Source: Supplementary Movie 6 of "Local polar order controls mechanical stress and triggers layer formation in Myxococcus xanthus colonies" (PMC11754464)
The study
The authors film densely packed layers of this rod-shaped gliding bacterium, whose cells can reverse direction, and measure cell orientation, velocity, polarity and force to ask how cell movements relate to the colony's layer structure.

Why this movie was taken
It follows one region around a +1/2 defect, a comet-shaped singular point in cell alignment. Left: bright-field image of the cells; red dot and line, +1/2 defect and its orientation; blue three-armed mark, -1/2 (triangular) defect; dashed white circle, analysed region, radius 12 µm. Right: total topological charge inside the circle (top) and volume change ΔV in µm³ (bottom); open circles mark the current time. Time runs from -5 to 10 min, about 15 s per frame; t = 0 is arbitrary. Cells do not grow or divide under these conditions. Scale bar 10 µm. The strain is not stated for this movie; it is probably the mglB::mVenus polarity strain on 1.5% agarose, with no fluorescence shown.

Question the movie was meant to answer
How do the cells, the defects and the amount of cell material inside the circle behave over time, and does the number of cell layers change?

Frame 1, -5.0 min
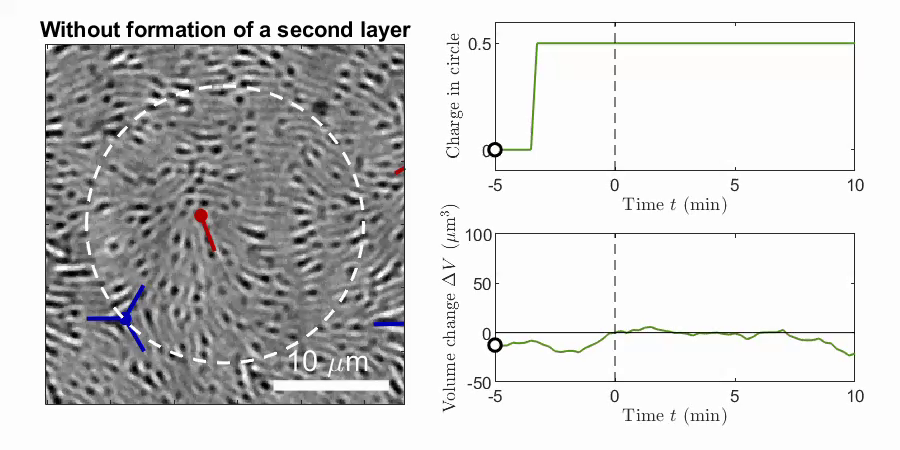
The system is a crowded sheet of Myxococcus xanthus, flexible rods that glide along their long axis and reverse by swapping their leading and trailing poles. In other work, Agl-Glt adhesion complexes and type IV pili drive this motility, and MglA and MglB set the polarity. Packed side by side, the rods align like an active nematic. Where alignment fails, defects form: in earlier studies, cells tended to accumulate and start new layers at +1/2 defects, and to open holes at -1/2 defects. Because these cells do not grow or divide, the material inside the circle can change only as cells cross its edge, so the test is whether a +1/2 defect gathers enough cells to force some upward.

At -5 min, cells run lengthwise and splay along the comet's tail, while those ahead of its head lie across that axis. A -1/2 defect sits at the circle's edge, and its charge cancels the +1/2, giving zero net charge. The circle holds about 12 µm³ less material than at t = 0, perhaps eight or nine cells' worth. The continuous, even packing, with no obvious hole or overlying patch, fits a single layer. One still frame cannot show which way cells are gliding or reversing.

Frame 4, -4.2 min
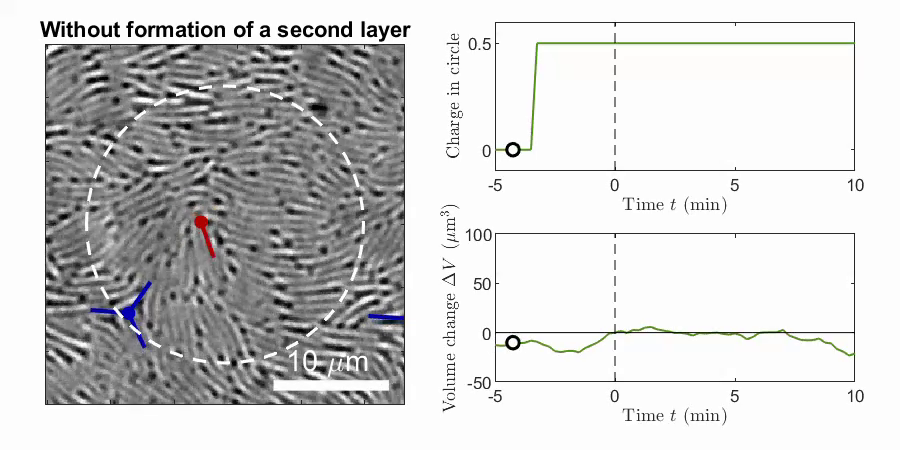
The nematic pattern holds nearly steady while individual cells are free to glide through it. A defect is a feature of alignment rather than a fixed group of cells, so rods can slide along their neighbours and reverse while the comet persists. The +1/2 core shifts only about half a micron, toward its own tail, little more than its frame-to-frame jitter. The -1/2 defect edges slightly inward and stays just inside the circle, keeping net charge at zero.

Cell volume rises by only a couple of µm³, so inflow and outflow across the edge nearly balance, and the core is not yet visibly accumulating cells. One possibility is that cells gliding in opposite directions, together with reversals, cancel most net transport, but polarity is not shown here.

The rods now look longer and sharper, most likely from a focus shift rather than a change in the cells. They reveal continuous bands arching around the comet's head, with no overlying patch or hole, which supports a single layer.

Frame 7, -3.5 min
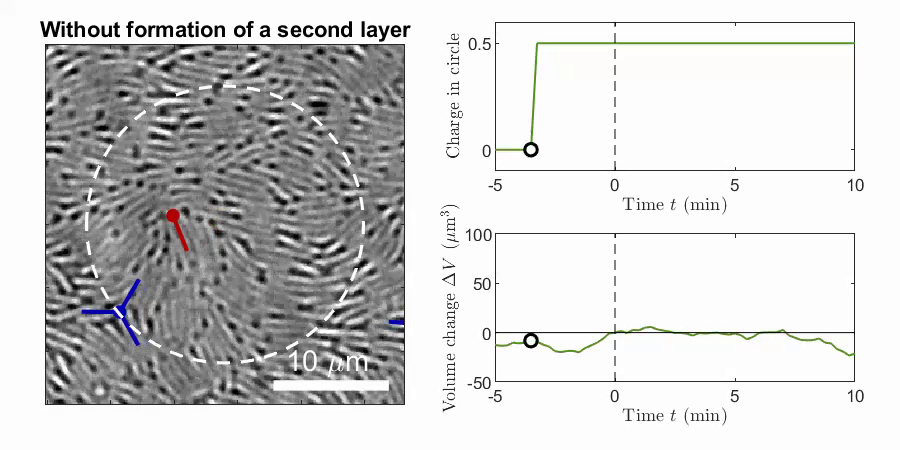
The alignment around the comet is now rearranging, with little net gain of cells. The +1/2 core first advances about 1 µm headward, then steps sideways toward the flank nearest the -1/2 defect, ending roughly 2.5 µm from where it started 45 s earlier. This is no longer jitter, and it reverses the slight tailward drift noted before. The last step alone covers about 1.6 µm in 15 s, over 6 µm/min, whereas single cells are reported to glide at roughly 2 µm/min [PMC10803039]. The texture of rods around the core drifts only about 0.3 µm over the whole interval, so the core moves mainly because those rods bend and slide into new alignments, rather than being carried as a fixed cluster. A headward component fits an extensile active nematic; the sideways part suggests uneven pushing by neighbouring streams.

The -1/2 defect slips about 0.7 µm outward and now straddles the circle's edge, so net charge is still zero but poised to change simply by its exit.

Cell volume rises only slightly, so flows across the edge remain nearly balanced. Rods stay densely packed around the core, with no overlying patch or hole visible.

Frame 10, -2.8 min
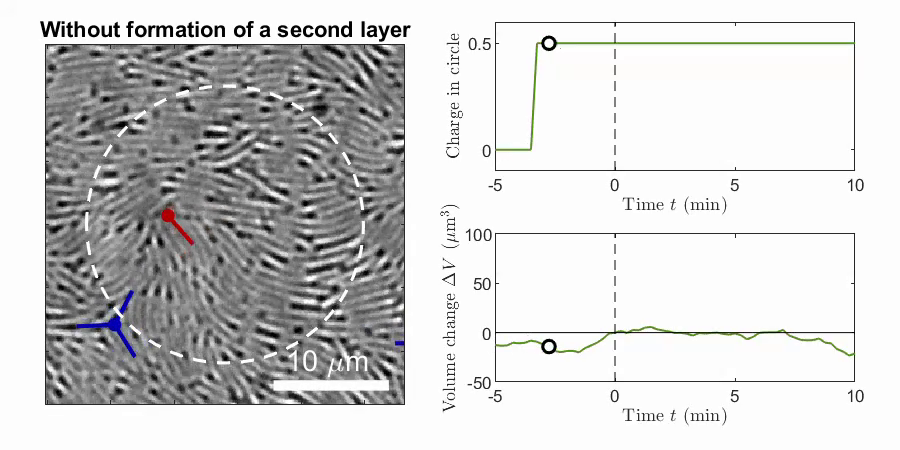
The sheet now holds an unpaired +1/2 defect within the circle, yet it is losing cells slightly rather than gathering them. Net charge steps from 0 to +1/2 by -3.2 min because the -1/2 defect slides out across the edge, about 1.2 µm over the interval. No defect is created or annihilated, and the pair simply moves about a micron farther apart. Neighbouring rods probably glide and bend into new alignments, carrying the triangular pattern outward.

Cell volume falls by about 6 µm³, probably a few cells' worth, so the small earlier gain has been undone and net outflow now slightly exceeds inflow. Positive charge alone is therefore not drawing cells in over these tens of seconds.

The +1/2 core drifts only about 0.4 µm, so its earlier sideways run has slowed. Its axis turns about 20°, almost all in the last 15 s, which could be local realignment or jitter in the fitted orientation. Rods still fan continuously from the core, with no overlying patch or hole.

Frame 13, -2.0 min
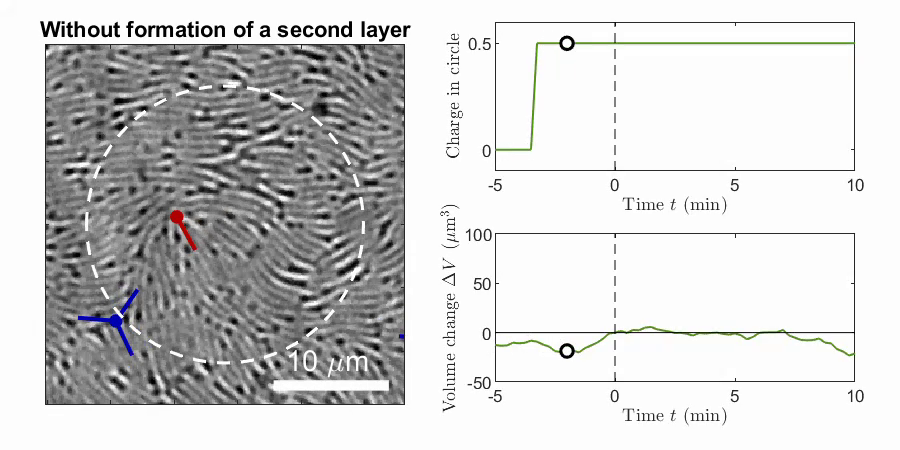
The sheet gives up a few more cells, then inflow and outflow come back into balance. Volume in the circle drops by about 5 µm³, almost all in the first 15 s, then stays near 20 µm³ below the t = 0 level although net charge remains +1/2. If the layer is about half a micron thick, the circle holds roughly 200 µm³, so this loss is only a few percent, which the remaining rods can probably absorb by packing slightly looser.

The defects move more than they travel. The -1/2 defect slips about a micron farther out, then returns to just beyond the edge, so the earlier separation does not last. The +1/2 core hovers, then jumps about 1 µm toward its opposite flank. Its axis swings back by about 25°, undoing the earlier turn, then half returns; that turn was therefore probably fluctuation, confined to the few rods next to the core. Neighbouring rods likely shift the pattern as they glide and bend. They still arch closely around the head. Farther out, on the flank away from the -1/2 defect, a few long rods splay into a shallow V, but faint rods still fill the wedge between them, so it is neither an open hole nor an overlying patch.

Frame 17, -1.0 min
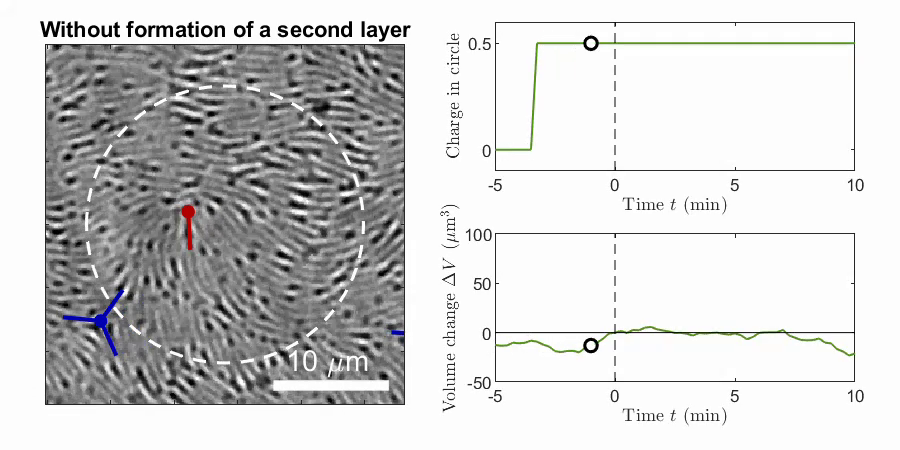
The sheet now begins to refill the circle. Volume stays flat near 20 µm³ below the t = 0 level until about -1.5 min, then rises by roughly 7 µm³ in 30 s, perhaps five cells' worth, as slightly more rods glide in than out. Net charge stays at +1/2 during both the earlier loss and this gain, so charge alone does not set the flow. Changes in gliding direction, including reversals, could tip the balance, but polarity is not shown.

The +1/2 core moves about 1 µm, mostly sideways away from the -1/2 defect and slightly headward at the end. The -1/2 slips about 1.4 µm outward, mostly in the last 15 s, leaving the pair about 1.7 µm farther apart. The comet's axis swings about 25° overall, probably as rods around the core bend and realign. Rods still fan from it in a continuous pattern, with no overlying patch or hole, so the small gain is probably absorbed by tighter packing within the layer.

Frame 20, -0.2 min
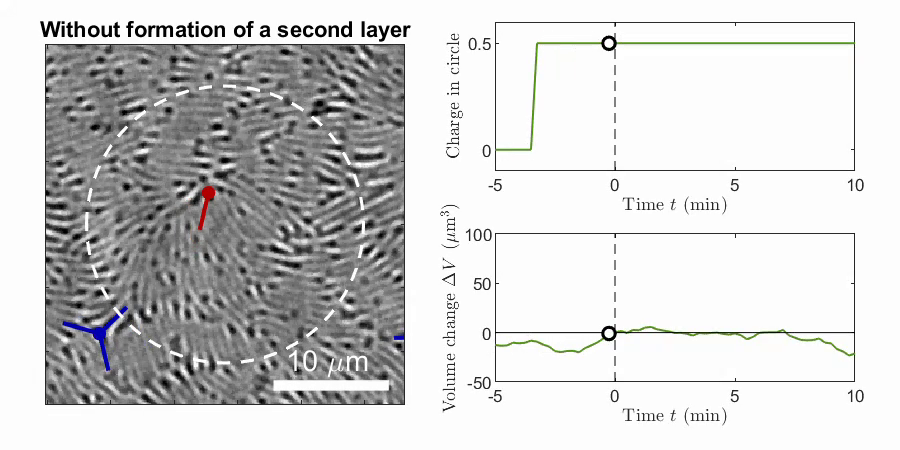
The sheet keeps gaining cells while its comet pattern advances. Volume climbs steadily by about 12 µm³, perhaps eight or nine cells' worth, and nears the t = 0 level. The earlier loss is thus more than made up while net charge stays at +1/2, so gliding and reversals probably tip the balance across the edge.

The +1/2 core moves roughly 2.4 µm, headward and away from the -1/2 defect, with most of the run in the last 15 s. Its headward part fits extensile activity. The core can outrun its cells because it jumps when rods just ahead of it realign, so that last step need not mean equally fast gliding. The axis swings about 15°, turning the tail toward the -1/2 defect, which slips about a micron, mostly outward. The pair is now about 3 µm farther apart, with continuous streams of splayed rods between them.

No patch overlies the rods, so the layer probably absorbs this gain, still only a few percent, by packing tighter.

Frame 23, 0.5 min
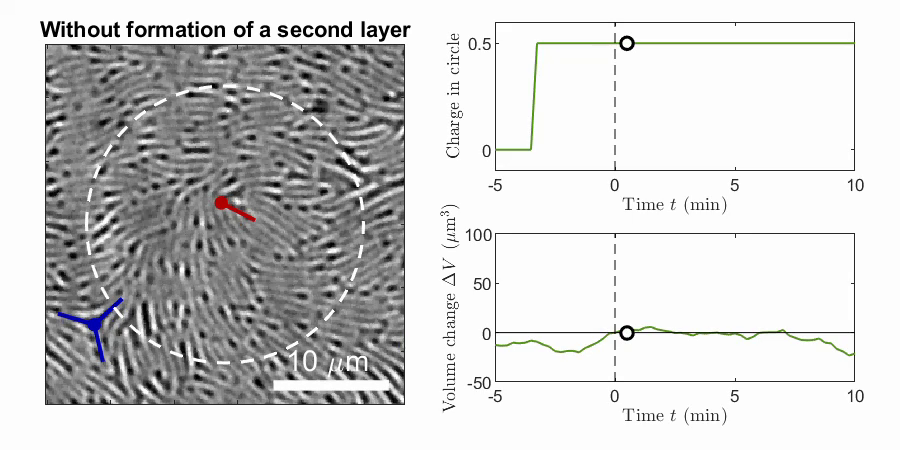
The sheet stops gaining cells and instead reorients its comet pattern, beginning at the core. Cell volume levels off at about its t = 0 value, so inflow and outflow balance again while net charge stays at +1/2. The recent gain therefore does not grow into runaway accumulation.

The comet's axis turns about 75°, by roughly 45° and then 25° in the first two 15 s steps before nearly settling, and its tail no longer points toward the -1/2 defect. That large turn belongs to rods within about 2 µm of the core; 4 to 5 µm out, the comet pattern turns only 20 to 30°. Probably rods next to the core glide and bend first, so a different sector of the splayed fan becomes the symmetry axis; no block of cells need rotate.

The +1/2 core shifts about 1.4 µm, sideways then tailward, then pauses, so headward propulsion alone cannot explain its path. The -1/2 slips about 0.9 µm outside the edge, leaving their separation unchanged. Some rods inside the circle near it show darker strips between them, perhaps slightly looser packing or a height difference, but no clear hole or overlying patch appears.

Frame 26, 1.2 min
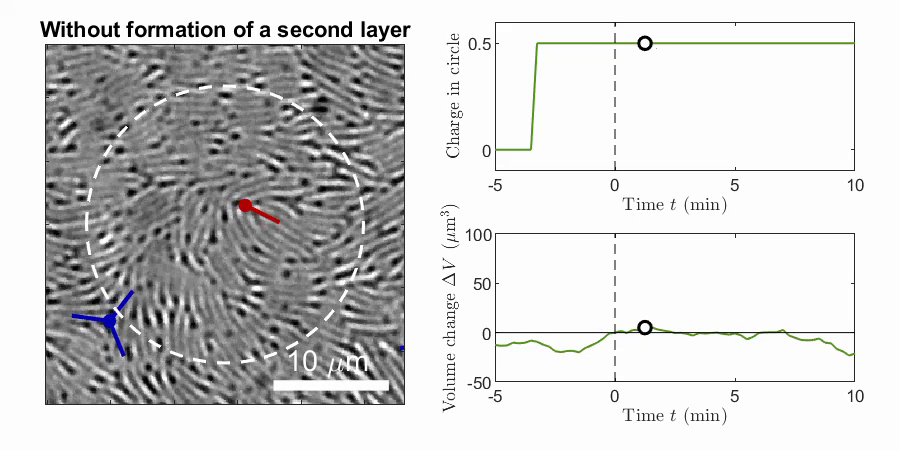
The sheet lets its comet pattern retreat tailward while gaining only a few cells. The +1/2 core moves about 2 µm, mostly toward its tail, in two bursts separated by a near pause. Its axis stays within several degrees, and the pattern 5 µm out begins to turn the same way, so the recent reorientation was real. In extensile nematics +1/2 defects self-propel headward [PMC8791053]; here the texture of rods around the core drifts tailward, by nearly 1 µm, so a local flow carries part of the retreat. The rest is probably rods just tailward of the core realigning. What drives the flow is not shown; uneven friction, neighbouring streams or a shift in gliding directions are possible.

The -1/2 defect shifts about 1.3 µm the same way, mostly in the later half, so their separation barely changes. It remains just outside the circle, leaving net charge at +1/2.

Cell volume rises by roughly 5 µm³, a slight net inflow despite the core's retreat. The strips near the -1/2 spread inside the circle and stay strong, but rods still separate them, so they look like uneven packing or height rather than a growing hole. No distinct overlying patch appears.

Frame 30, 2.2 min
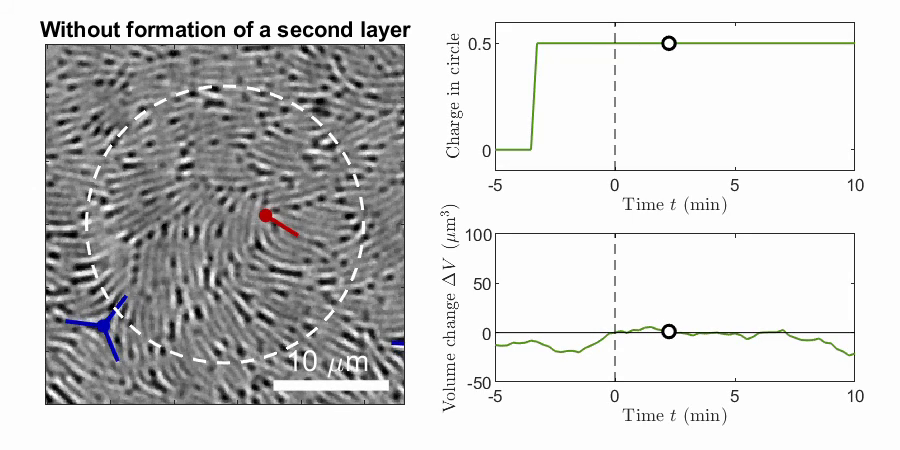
The sheet keeps carrying its comet pattern tailward, and the small surplus of cells leaks away. The +1/2 core retreats about 2 µm, now as a steady drift that slows slightly rather than in bursts, while its axis stays within about 10°. The comet pattern out to 5 µm now shares that axis, so the surroundings have caught up with the core's earlier turn. With the previous retreat, that makes roughly 4 µm against the headward motion expected of a simple extensile nematic. The texture of rods around the core drifts over 1 µm the same way, so a local tailward flow accounts for about half of this step, and realignment of rods behind the core probably for the rest.

The -1/2 defect jitters, with a net outward shift of about 0.7 µm, so the pair separates by roughly 1.5 µm, and the rods between them form a smoother fan. Net charge stays at +1/2.

Cell volume peaks near 1.5 min, then falls by about 4 µm³, back to near its t = 0 value. This modest excess relaxes rather than piling up. The strips weaken beside the -1/2 while contrast between rods grows deeper in the fan, perhaps as a packing or height difference moves through it. No overlying patch or hole appears.

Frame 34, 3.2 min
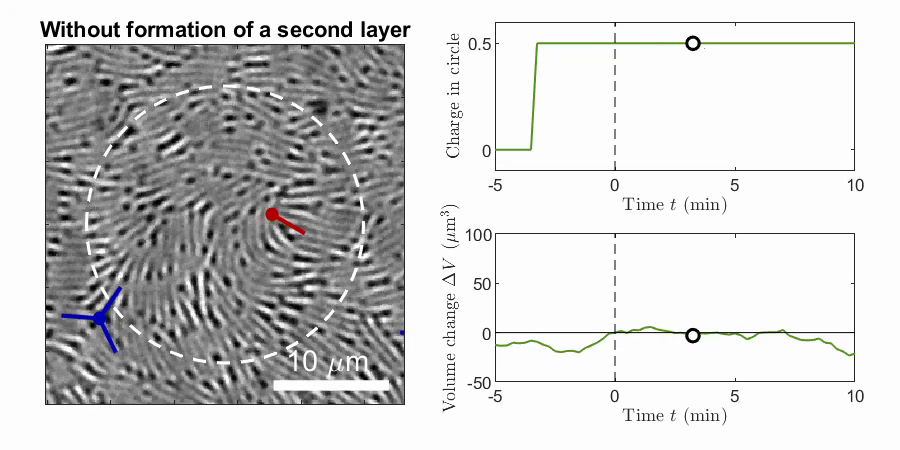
The sheet's comet pattern nearly stalls, with only a slight loss of cells. The +1/2 core ends about 0.6 µm farther tailward, after a small sideways shift, so the pattern's retreat has largely spent itself. Its axis flips back and forth within about 10° and ends where it began. The texture of rods around it still drifts tailward by about 0.8 µm, so the flow has not stopped; probably headward self-propulsion or realignment now offsets part of it.

The -1/2 defect nudges about 0.6 µm toward the circle, then backs out without crossing, leaving net charge at +1/2. Cell volume falls by roughly 4 µm³, in one early and one late step, probably only a few cells' worth.

Rods stay closely aligned in the fan between the defects, where contrast between neighbours grows a little stronger still. Its changing position suggests passing differences in packing or rod height, perhaps with focus contributing. No hole opens and no patch overlies the layer.

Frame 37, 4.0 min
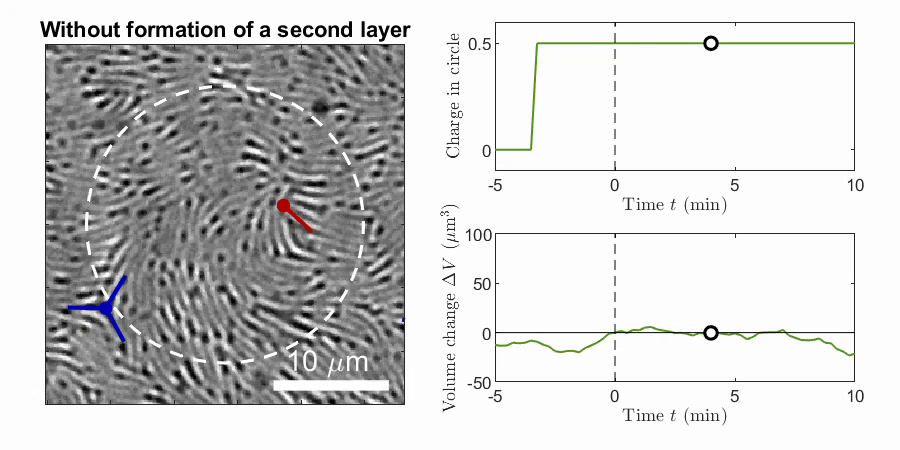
The sheet shifts both defects while its cell content hardly changes. The +1/2 core moves about 1.2 µm, mostly sideways and slightly tailward, nearly all in one 15 s step. Its axis turns about 20° in that same step and ends about 10° from its start. A coupled jump and turn suggests that rods on one flank of the core bent or slid into a new alignment, rather than a steady push along the comet axis; the surrounding texture of rods keeps its slow tailward drift.

The -1/2 defect instead creeps steadily, about 1 µm overall, to within roughly half a micron of the circle. Separation barely changes, but one defect jumps while the other creeps, so rods near each core probably rearrange largely on their own. With the -1/2 still outside, net charge stays at +1/2.

Volume recovers 2 to 3 µm³ in the first 15 s and then stays near zero, so the preceding loss was a passing dip. Contrast between rods sharpens around the core and shifts within the fan, but no hole or overlying patch appears in the circle.

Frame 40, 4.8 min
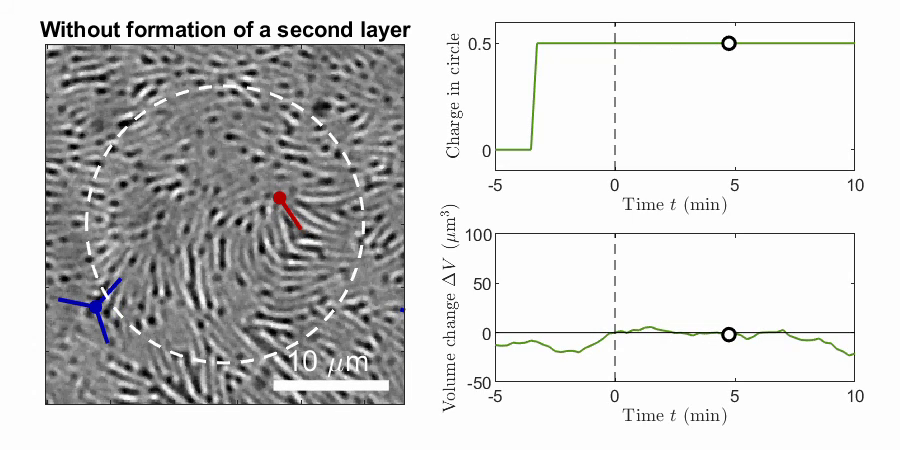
The sheet's comet pattern turns headward again, while cell content stays nearly constant. The +1/2 core first slips about 0.4 µm back, then recovers and moves beyond its starting point, for a net headward gain of about 0.7 µm. This is the direction expected of an extensile nematic, but it is small after the long retreat and could still be fluctuation; the texture of rods around the core has not yet turned headward with it. The axis holds steady, then swings about 12° in the last 15 s.

In that same step the -1/2 defect, almost still until then, jumps about 0.7 µm outward and turns slightly. The pair separates by nearly 1 µm. Rods near each core probably realign partly independently, though the shared timing could reflect stress transmitted through the packed rods.

Longer, smoothly curved files now bridge the fan, probably through realignment, with focus contributing. Volume slips only 1 to 2 µm³, perhaps one cell's worth, so flows across the edge still balance. No hole or overlying patch appears.

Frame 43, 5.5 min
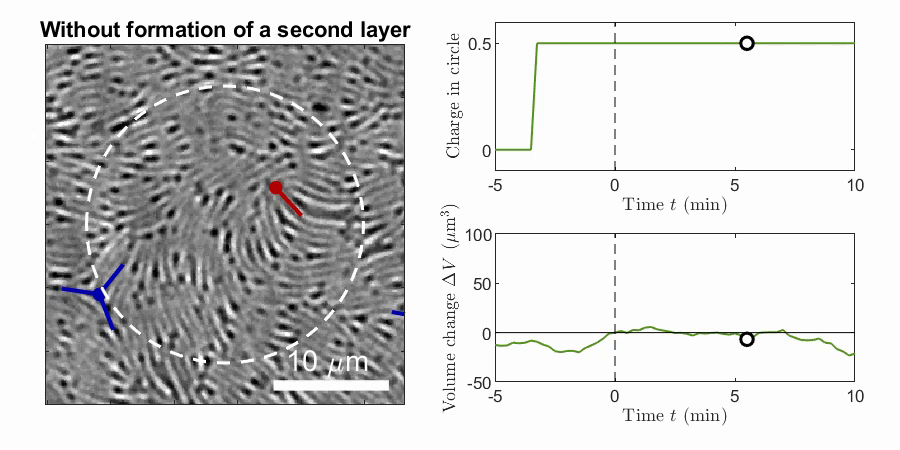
The sheet keeps carrying its comet pattern headward while losing a few cells. The +1/2 core advances about 1 µm, mostly in the last two 15 s steps, with its axis turning only about 6°. Added to the previous gain, this makes my suggestion that the turn headward was fluctuation less likely. Extensile stress from gliding rods probably drives the core again, though local flow could contribute.

The -1/2 defect moves about 1.2 µm in a similar direction, in early and late bursts, and ends roughly 0.6 µm outside the circle, so net charge stays at +1/2. The pair closes by only about half a micron. The differing timing favours partly independent realignment at each core within a shared drift of the fan.

Cell volume falls about 5 µm³, mostly late, probably three or four cells' worth. The earlier headward run coincided with a gain, so core motion does not by itself set net inflow. Rods remain closely packed, with no hole or overlying patch.

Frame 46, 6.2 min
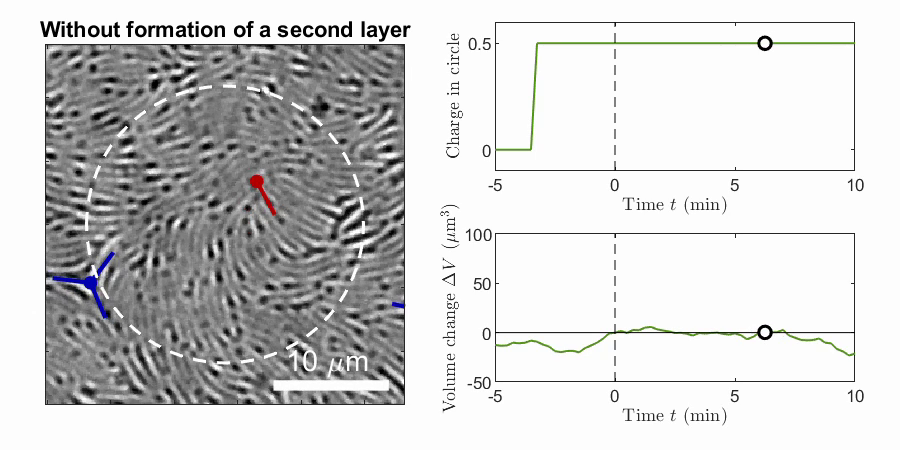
The sheet regains the cells it had just lost while its comet pattern continues headward. Cell volume rises by about 7 µm³, nearly all in the first 30 s and perhaps five cells' worth, then levels off near its t = 0 value, so the loss at 5.5 min was another passing dip. The previous headward advance accompanied a loss and this one a gain, again showing that core motion does not by itself set net inflow.

The +1/2 core moves about 1.7 µm, headward and toward the -1/2 flank, in two steps separated by a pause. Its axis swings about 30° and then half recovers. The -1/2 defect slides about 1.2 µm along the outside of the circle, mostly early, so net charge stays at +1/2 while the pair closes by about 1 µm. The fan between them now shows longer, smoother arcs, probably because rods bend and slide into alignment, with focus contributing.

At the edge farthest from the -1/2 defect, a few rods now enter the circle obliquely to their neighbours, with strong contrast between them. They may be wedged in or slightly tilted, but the site is only 2 to 3 µm across, far too small to count as a second layer. No open hole appears.

